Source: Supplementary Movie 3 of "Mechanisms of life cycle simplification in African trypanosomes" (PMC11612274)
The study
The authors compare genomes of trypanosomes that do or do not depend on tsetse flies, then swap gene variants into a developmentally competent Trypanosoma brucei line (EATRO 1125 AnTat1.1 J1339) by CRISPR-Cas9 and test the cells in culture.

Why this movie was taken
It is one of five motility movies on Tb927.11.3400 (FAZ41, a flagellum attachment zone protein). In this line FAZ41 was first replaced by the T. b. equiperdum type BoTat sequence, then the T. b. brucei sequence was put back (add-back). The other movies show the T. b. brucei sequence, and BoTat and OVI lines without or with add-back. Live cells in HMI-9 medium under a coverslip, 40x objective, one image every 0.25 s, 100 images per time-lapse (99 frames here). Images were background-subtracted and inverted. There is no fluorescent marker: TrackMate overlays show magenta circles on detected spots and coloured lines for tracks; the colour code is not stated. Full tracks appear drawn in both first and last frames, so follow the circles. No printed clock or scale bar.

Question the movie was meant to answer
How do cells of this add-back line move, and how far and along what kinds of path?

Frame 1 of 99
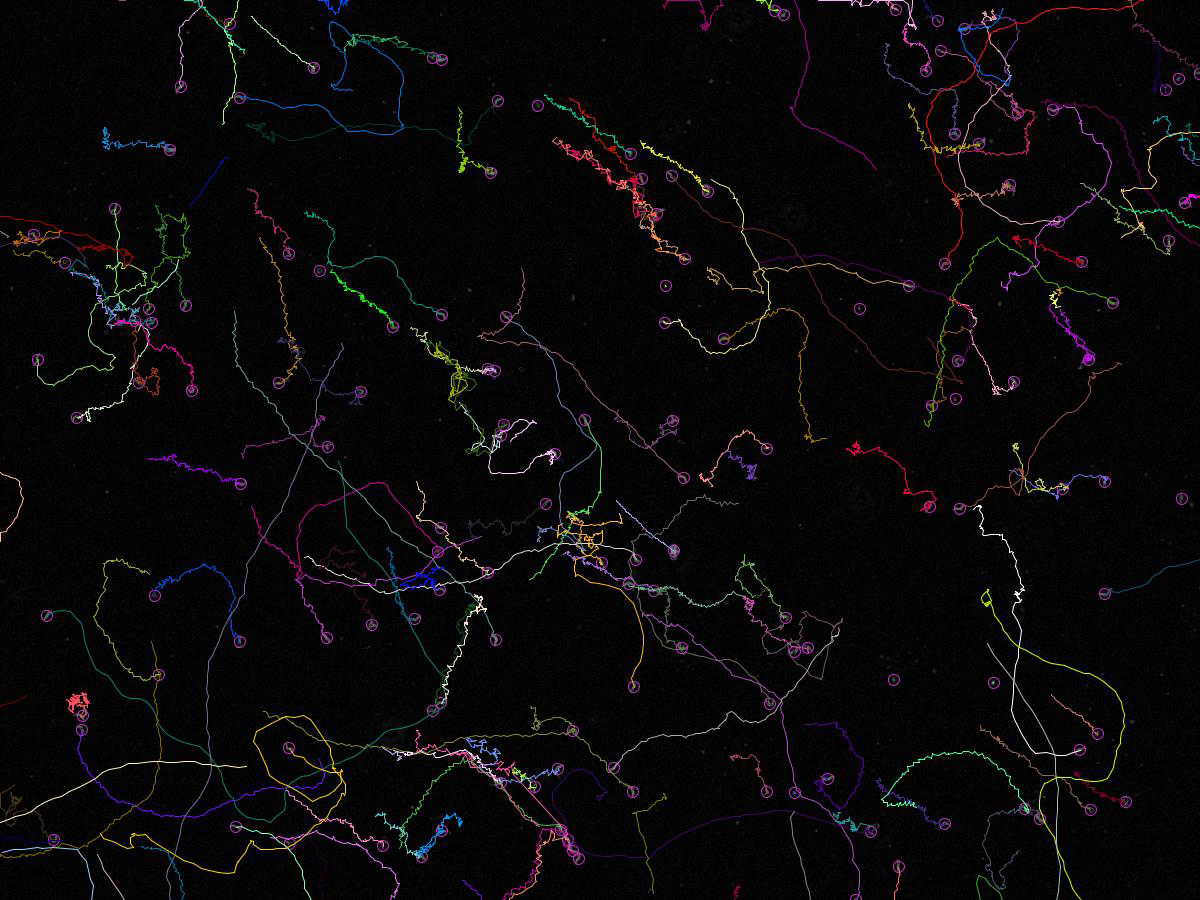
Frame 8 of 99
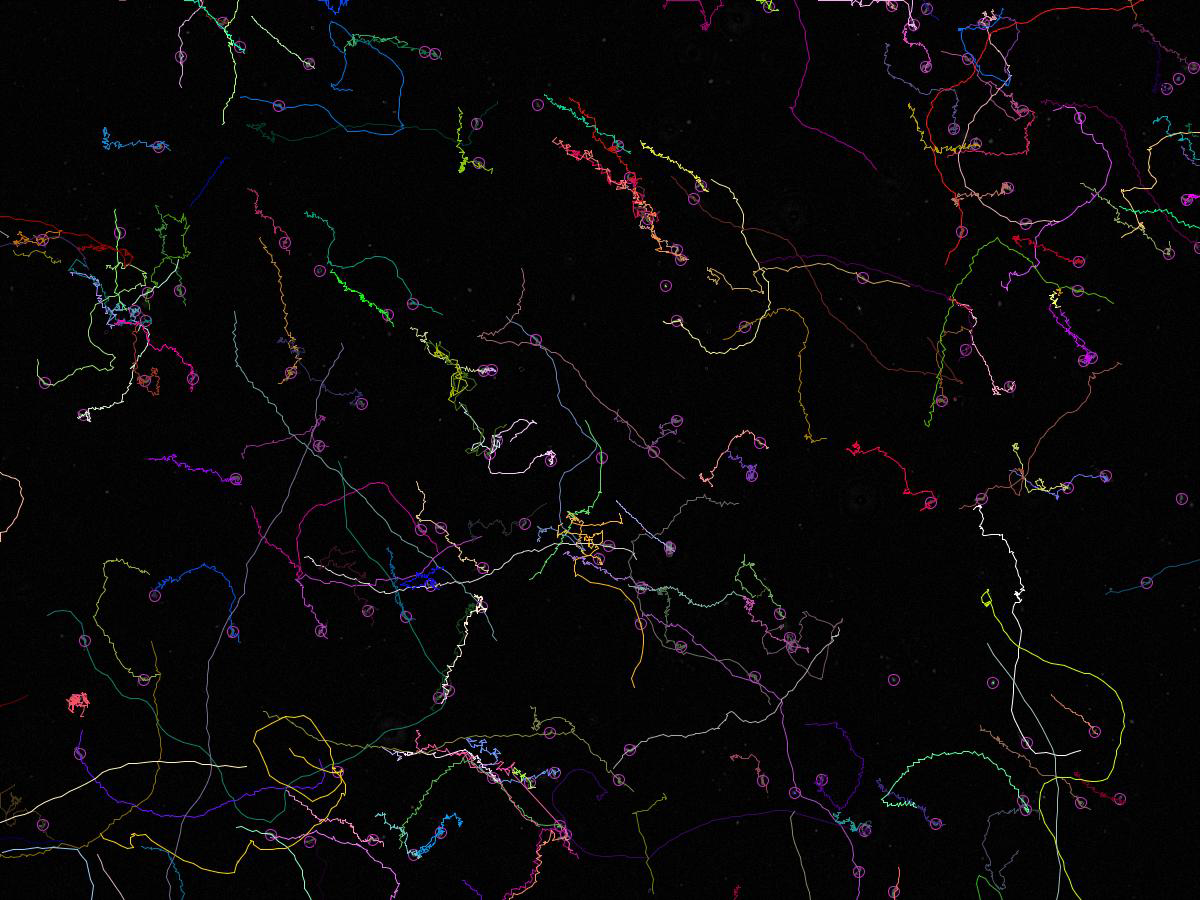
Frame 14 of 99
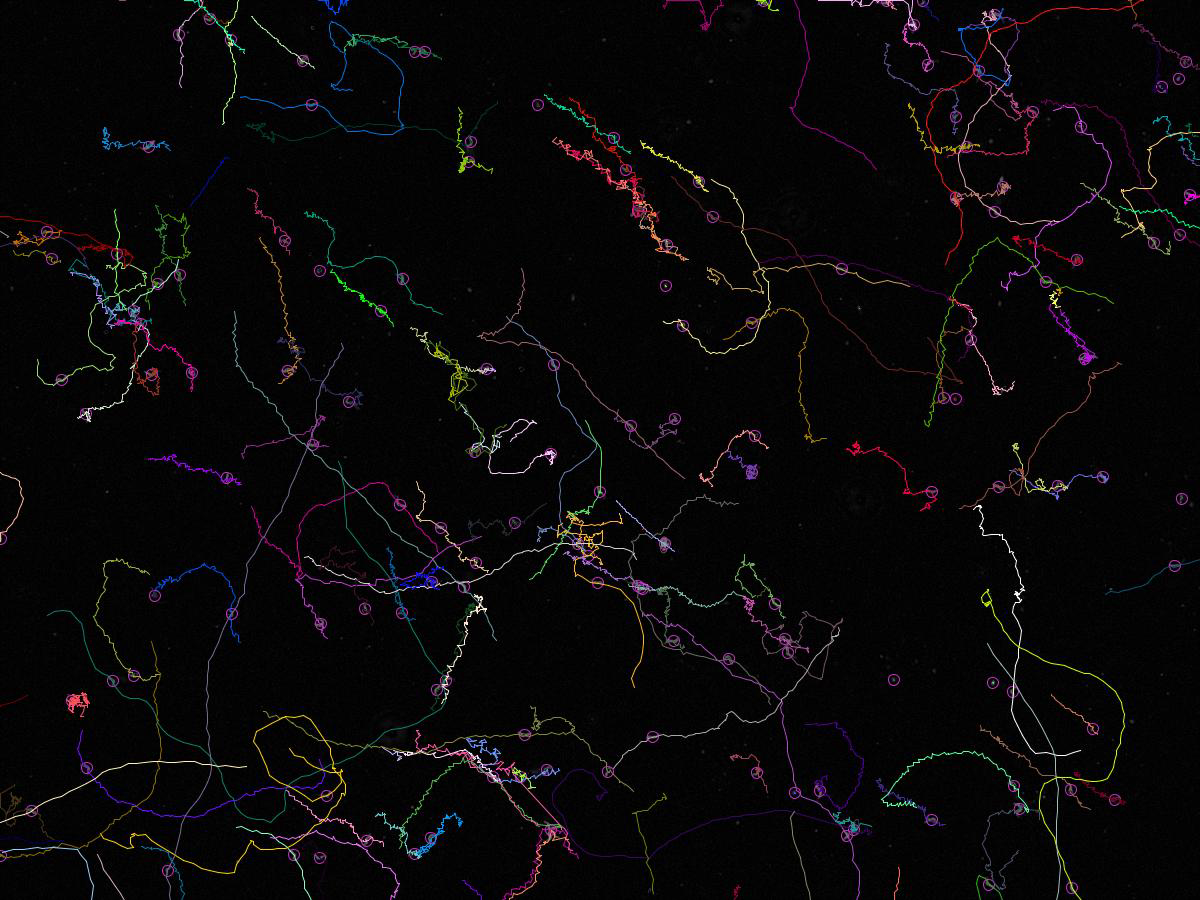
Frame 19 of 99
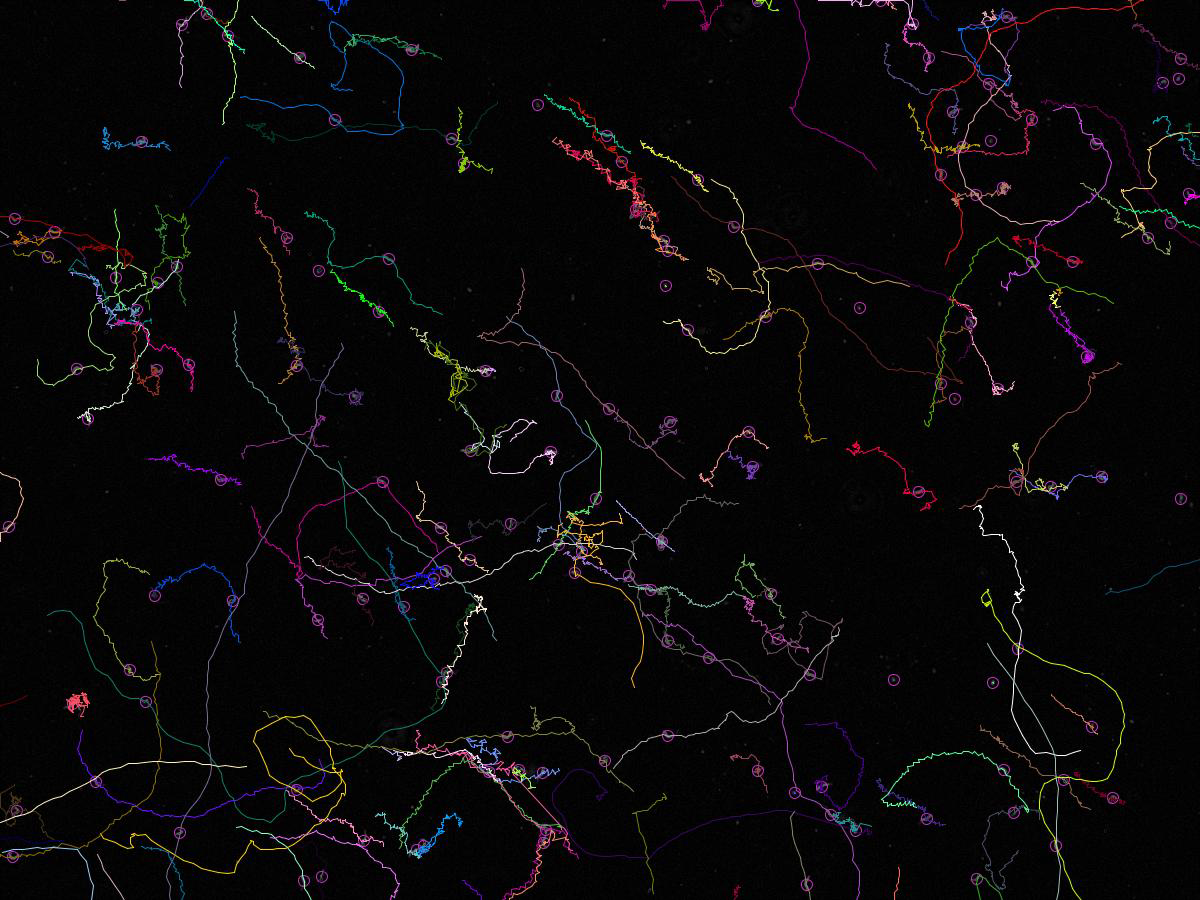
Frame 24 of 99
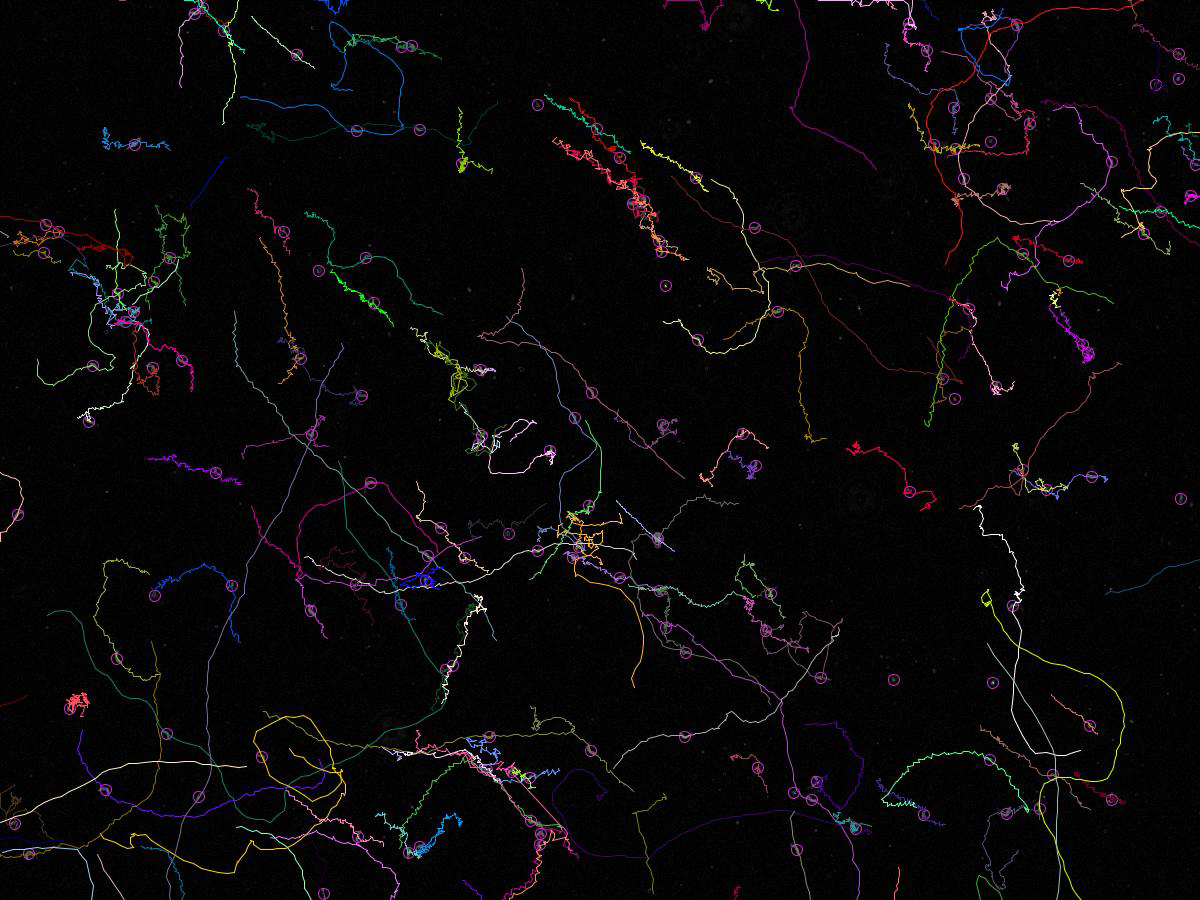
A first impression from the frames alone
A cell pauses, runs round a hairpin, pauses at its tip, then appears to go back along the same arm. Seen: the circle lingers near the right-hand knot for about the first 6 s, runs round the bottom of the hairpin (about frames 34-57) and climbs to the upper tip by about frame 79. It holds there about 2-3 s and in frames 93-99 moves back along nearly the arm it arrived by. The notes do not describe this cell. With the tangle cell that backed out, it would be a second out-and-back path, here with no obvious crowd at the tip. Known: trypanosomes can reverse their beat and swim backward, reported both spontaneously and near obstacles. Inference: pause followed by retracing may be a recurrent reversal mode in this line; a U-turn is also possible.

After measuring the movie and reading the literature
Apparent backtracking trypanosome actually tumbles and turns round
One swimming trypanosome that seemed to stop and back up along its own path most likely tumbled in place, turned its body round and swam off with the same end in front on a separate nearby path, which is ordinary trypanosome swimming.

Two limits come first. No beat direction can be read at 4 frames per second, and I have no visually verified backward swimmer to calibrate the leading-end test. The finding concerns one cell and one event.

A bloodstream trypanosome normally swims with its flagellum tip in front. If a cell stops and leaves along its own path, it may have backed out with the flagellum trailing, or tumbled, swung round and swum off forwards.

The cell is real and is one tracked object through all 99 frames. No tracked neighbour came within 68 px at the crossing or 90 px at the tip, and the drawn line has one colour. The timing holds: about 7 s of jitter, a lower run, a climb, a 3 s hold with net movement of 1.1 px, and departure in frames 91-99.

The retracing does not hold. The return path separates within a few frames and settles 9-11 px from the outbound arm, about one marker diameter and somewhat less than a cell length (images). The reader listed a clear offset as a refutation.

The body probably turned. A faint end projects beyond the ring. Among readable frames it was ahead of motion in 14 of 15 on the lower run, 16 of 16 on the climb and 7 of 7 on the return. During the hold it pointed in several directions. The return signal is weak: only 2 frames pass the strict cut-off, and a version that masks the drawn track left two, one ahead and one sideways. That the faint end is the flagellum tip is inferred: it was mostly ahead in 48 of 51 isolated moving cells here, and tip-led swimming is published.

A recurrent reversal mode is not supported. Turns of 135 degrees or more follow 6 of 40 pauses here, 3 of 16 in the brucei line and 12 of 98 in OVI:add-back; uniform headings would give 25%. With crowded events removed the counts are 4 of 24, 1 of 10 and 4 of 30, and none of the three histograms differs from uniform. So there is no excess of reversals, but I claim no deficit either. BoTat and OVI have too few events. A few isolated cells in other lines had the faint end mostly behind (1 of 25 and 4 of 114); whether they swim backward is unchecked.

The source paper plots only straight-line speed (Fig. 2f; text; supplements). Stopping, tumbling, reorienting and running again is long described (PMC3116898; PMC3358310; PMC9536576). Sustained backward swimming belongs to tight obstacle fields (PMC3499580). This is ordinary run-and-tumble motion; nothing new remains.

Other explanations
1) Backing out with the flagellum trailing: about 4%. For: 157-degree heading change after a pause. Against: faint end ahead on the return in 7 of 7 readable frames; path offset.
2) A smooth or whip-like U-turn rather than a random tumble: about 4%. For: the final heading is close to opposite. Against: 3 s hold with net 1.1 px and projection swinging through several directions.
3) Two cells swapped: about 1%. Against: no tracked neighbour within 68 px at the crossing or 90 px at the tip, single line colour. An undetected, out-of-focus cell is not excluded.
4) Other or tracking error: about 1%.
Separate population claim, a recurrent reversal mode in this line: about 3%. Turns of 135 degrees or more are 6/40 here, 3/16 in brucei, 12/98 in OVI:add-back; a uniform choice of heading would give 25%. These three histograms are not distinguishable from uniform once crowded events are removed (p = 0.17, 0.22, 0.11), so I claim only no excess of reversals, not a deficit.
Short base-to-tip beats during the tumble are plausible from PMC3499580 and PMC9536576 but cannot be seen here.

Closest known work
Nearest: PMC3116898 (opened by keyword). Intermediate walkers swim flagellum-tip first, 'occasionally stop, tumble and reorient themselves and then move directionally again'. Same behaviour; this differs only in cell line. Nothing is left as new.
PMC3358310 (opened): switching between swimming and tumbling in wild-type cells, two-state run-and-tumble model in 3D.
PMC3499580 (opened): without obstacles, beat reversal occurs randomly and gives tumbling and changed direction; sustained backward swimming, flagellum trailing, in close pillars or collagen. That is the rival.
PMC9536576 (opened): occasional pauses followed by a tumbling manoeuvre that reorients the cell.
PMC6759355 (opened): T. carassii inverts direction by a whip-like motion or by swimming backward; other species, in vivo for the whip.
PMC11612274 (source, opened): same movie, speeds only.

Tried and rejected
- Flagellum-trailing return: tested by leading end; not supported.
- Identity swap: tested by neighbour distance and line colour; not supported.
- Recurrent retrace mode: tested in five movies; no excess.
Measurements that went against me or weakened my reading:
- The track-masked tip test left only 2 readable return frames, one of them 'side'.
- With no cut-off the projection is 'behind' in 4/28, 3/21 and 1/9 frames of lower run, climb and return.
- I first suspected neighbour contamination for all 'behind' readings (238 of 1372). Among isolated cells they drop to 106 of 830 but do not vanish, so this is only part of the reason.
- In other lines a few isolated cells have the projection mostly behind (brucei 1/25, OVI:add-back 4/114; main 0/51). These could be true backward swimmers or misread cells; I did not check them by eye. They show only that the measure can return 'behind'.
- The falling turn histogram of OVI:add-back (p=0.0004) weakens to p=0.11 when crowded events are removed; I no longer use it as evidence of a deficit.
- Tight offsets under 6 px exist: 1/6 main, 2/3 brucei, 1/12 OVI:add-back. I viewed one brucei and the OVI:add-back case; both had a second circle close by. One main-movie case (offset 5.0 px, frames 38-63) is isolated and was not viewed; its few readable frames have the faint end ahead both before and after (1 and 1).
Limits: no scale bar, so pixels only; one short movie per line.

